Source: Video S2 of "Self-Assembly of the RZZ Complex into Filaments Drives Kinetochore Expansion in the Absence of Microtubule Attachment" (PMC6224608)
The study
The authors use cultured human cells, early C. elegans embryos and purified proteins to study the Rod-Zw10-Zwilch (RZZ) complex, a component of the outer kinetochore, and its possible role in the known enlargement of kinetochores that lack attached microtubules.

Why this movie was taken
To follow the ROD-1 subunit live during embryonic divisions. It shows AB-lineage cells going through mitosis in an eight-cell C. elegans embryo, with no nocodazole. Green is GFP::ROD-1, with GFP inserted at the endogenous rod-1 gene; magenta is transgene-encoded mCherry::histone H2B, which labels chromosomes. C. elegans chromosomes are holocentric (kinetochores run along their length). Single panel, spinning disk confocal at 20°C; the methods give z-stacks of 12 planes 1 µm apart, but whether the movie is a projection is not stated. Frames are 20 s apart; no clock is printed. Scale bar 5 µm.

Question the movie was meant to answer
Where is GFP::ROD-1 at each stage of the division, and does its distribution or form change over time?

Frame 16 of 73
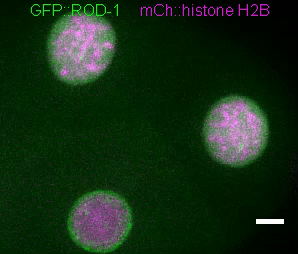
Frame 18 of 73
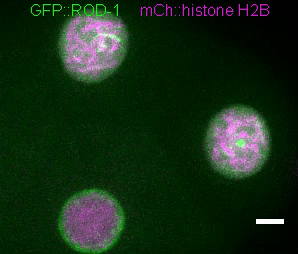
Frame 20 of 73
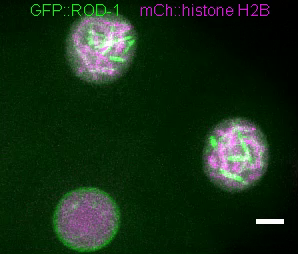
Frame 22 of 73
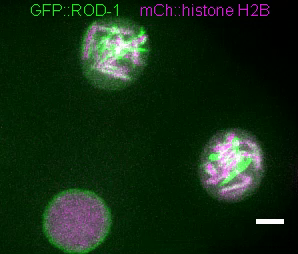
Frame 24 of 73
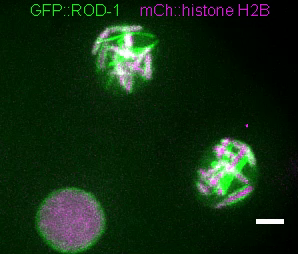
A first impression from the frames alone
Endogenously tagged ROD-1 assembles into micrometre-long rods inside intact prophase nuclei, without nocodazole. Seen: within about 100 s, diffuse nuclear ROD-1 gives rise to first one strand or focus, then many thick rods 2-7 µm long, while the nucleus is round and still holds its H2B haze. Many rods contain little H2B and do not follow chromosome bars. Established: RZZ is expected as a kinetochore layer, expanded mainly when microtubules are absent. Inference: RZZ has an intrinsic ability to polymerise away from kinetochores. The same activity could build the expanded outer kinetochore layer. Three nuclei do this independently.

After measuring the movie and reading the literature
Tagged ROD-1 forms rods inside nuclei: already published
In eight-cell worm embryos, GFP-tagged ROD-1, a protein of the chromosome-attachment machinery, does condense into micrometre-long rods inside nuclei shortly before the nuclear envelope opens, but this is the published result of this very movie, and the authors themselves suspect the tag helps it happen.

ROD-1 is a subunit of the RZZ complex, normally a layer on kinetochores. The first reader saw it form long rods inside closed prophase nuclei without nocodazole. That is correct, and it is the result the movie was published to show.

Rods form in 3 of 3 nuclei followed. The two AB nuclei are smooth in green until about frame 16; strands then appear, and rods cover 13-22% of the nuclear disk by frame 21. The lagging nucleus repeats this from frame 39-40, reaching 24% by frame 45. Objects reach about 7 µm. Nuclear H2B haze, a stand-in for an intact envelope, collapses about 80-180 s after onset. H2B beneath the rods is near the level under the same shapes rotated in the nucleus in 19 of 20 nucleus-frames; the first strand in the top nucleus lies on H2B. Saturation was negligible at onset and no frames were duplicated.

In Video S1, rods appear in 5 of 5 eight-cell nuclei that reached mitosis in view. AB, ABa, ABp and EMS show only threads that vanish at anaphase, a call made by eye. Nuclear GFP is lower in the earlier AB cells, but EMS overlaps the dimmest eight-cell AB nucleus, so these values do not establish one threshold.

The paper reports the same event: filaments within about 40 s, about 3 min before envelope breakdown, without nocodazole, separate from kinetochores (Fig. 4C). It counts 48/48 AB and 36/36 MS/E cells, and none after mild ROD-1 depletion. A truncated ROD-1 supplied the Zw10, Zwilch, Spindly and KNL-1 tests and the in vitro filaments, so many of the reader's proposed checks were done.

The interpretation needs trimming. The movie shows only tagged ROD-1; RZZ composition and mechanism are untested in it. The authors speculate that GFP on the β-propeller exacerbates assembly. Full-length GFP::RZZ made no filaments in vitro and full-length mCherry::ROD-1 made none in embryos; untagged ROD-1 made them in mitosis only in nocodazole, from kinetochores. A capacity to polymerise is well supported by the paper; spontaneous assembly of native RZZ away from kinetochores in mitosis is not shown. Human RZZ-Spindly polymerises in vitro too, with MPS1.

One loose end: the single P2 nucleus in Video S1 shows thick strands and leaves a bright body beside P3. The paper's table omits P2. It is only a lead.

Verdict: real, fully reported by the source paper, low interest.

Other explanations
1) Rods are kinetochore stripes along holocentric chromosomes: about 3% for the thick rods. Against: H2B under rods near the rotated level in 19/20 nucleus-frames; rods later lie off the metaphase plate and outlast anaphase. For: the first top strand does lie on H2B (z = 3.8), and thin kinetochore signal appears at the same time.
2) Rods are mainly a product of the GFP tag with no native counterpart: about 11%. For: none in untreated untagged embryos; full-length mCherry::ROD-1 does not make them; the authors' own tag speculation. Against: untagged ROD-1 forms filaments in nocodazole; ROD-1-dependent linear elements in meiosis; tag-free ROD-1(Δ1-372)-Zw10 filaments in vitro; gfp::rod-1 embryos are viable. No untagged embryo was imaged in these movies. A partial tag effect is part of the best explanation.
3) Imaging artefact (bleed-through, saturation, compression): under 1%. Against: green-specific, persistent over many frames, 3/3 nuclei here and 5/5 in Video S1.

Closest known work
PMC6224608 (source paper, opened): same event, same movie; adds counts, a concentration test, genetics and in vitro assembly. Nothing of the finding is left as new.
PMC10711656 (opened): human RZZ-Spindly polymerises in vitro with MPS1, and cites the source paper for RZZ-Spindly as the corona building block. Same: RZZ-based filaments. Different: human proteins, Spindly- and MPS1-dependent, no nuclear rods; worm GFP::ROD-1 filaments form without SPDL-1.
PMC6303103 (opened at search terms): C. elegans BUB-1 recruits RZZ to kinetochores; the words searched gave no ROD-1 filaments.
PMC10630089 and PMC12429063 (not opened; abstract openings): human corona as an RZZ-based polymer.

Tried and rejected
Kinetochore stripes as the source of the rods (rotated-mask test, 19/20 frames at or below chance). Formation after NEBD (H2B haze timing). Spliced frames and saturation. A single brightness threshold for all Video S1 cells: neither proved nor refuted, with EMS and one AB nucleus overlapping. The detector does not separate kinetochore threads from filaments in Video S1; it also fires in AB, ABa, ABp and EMS, and those were called threads by eye because they vanish at anaphase.

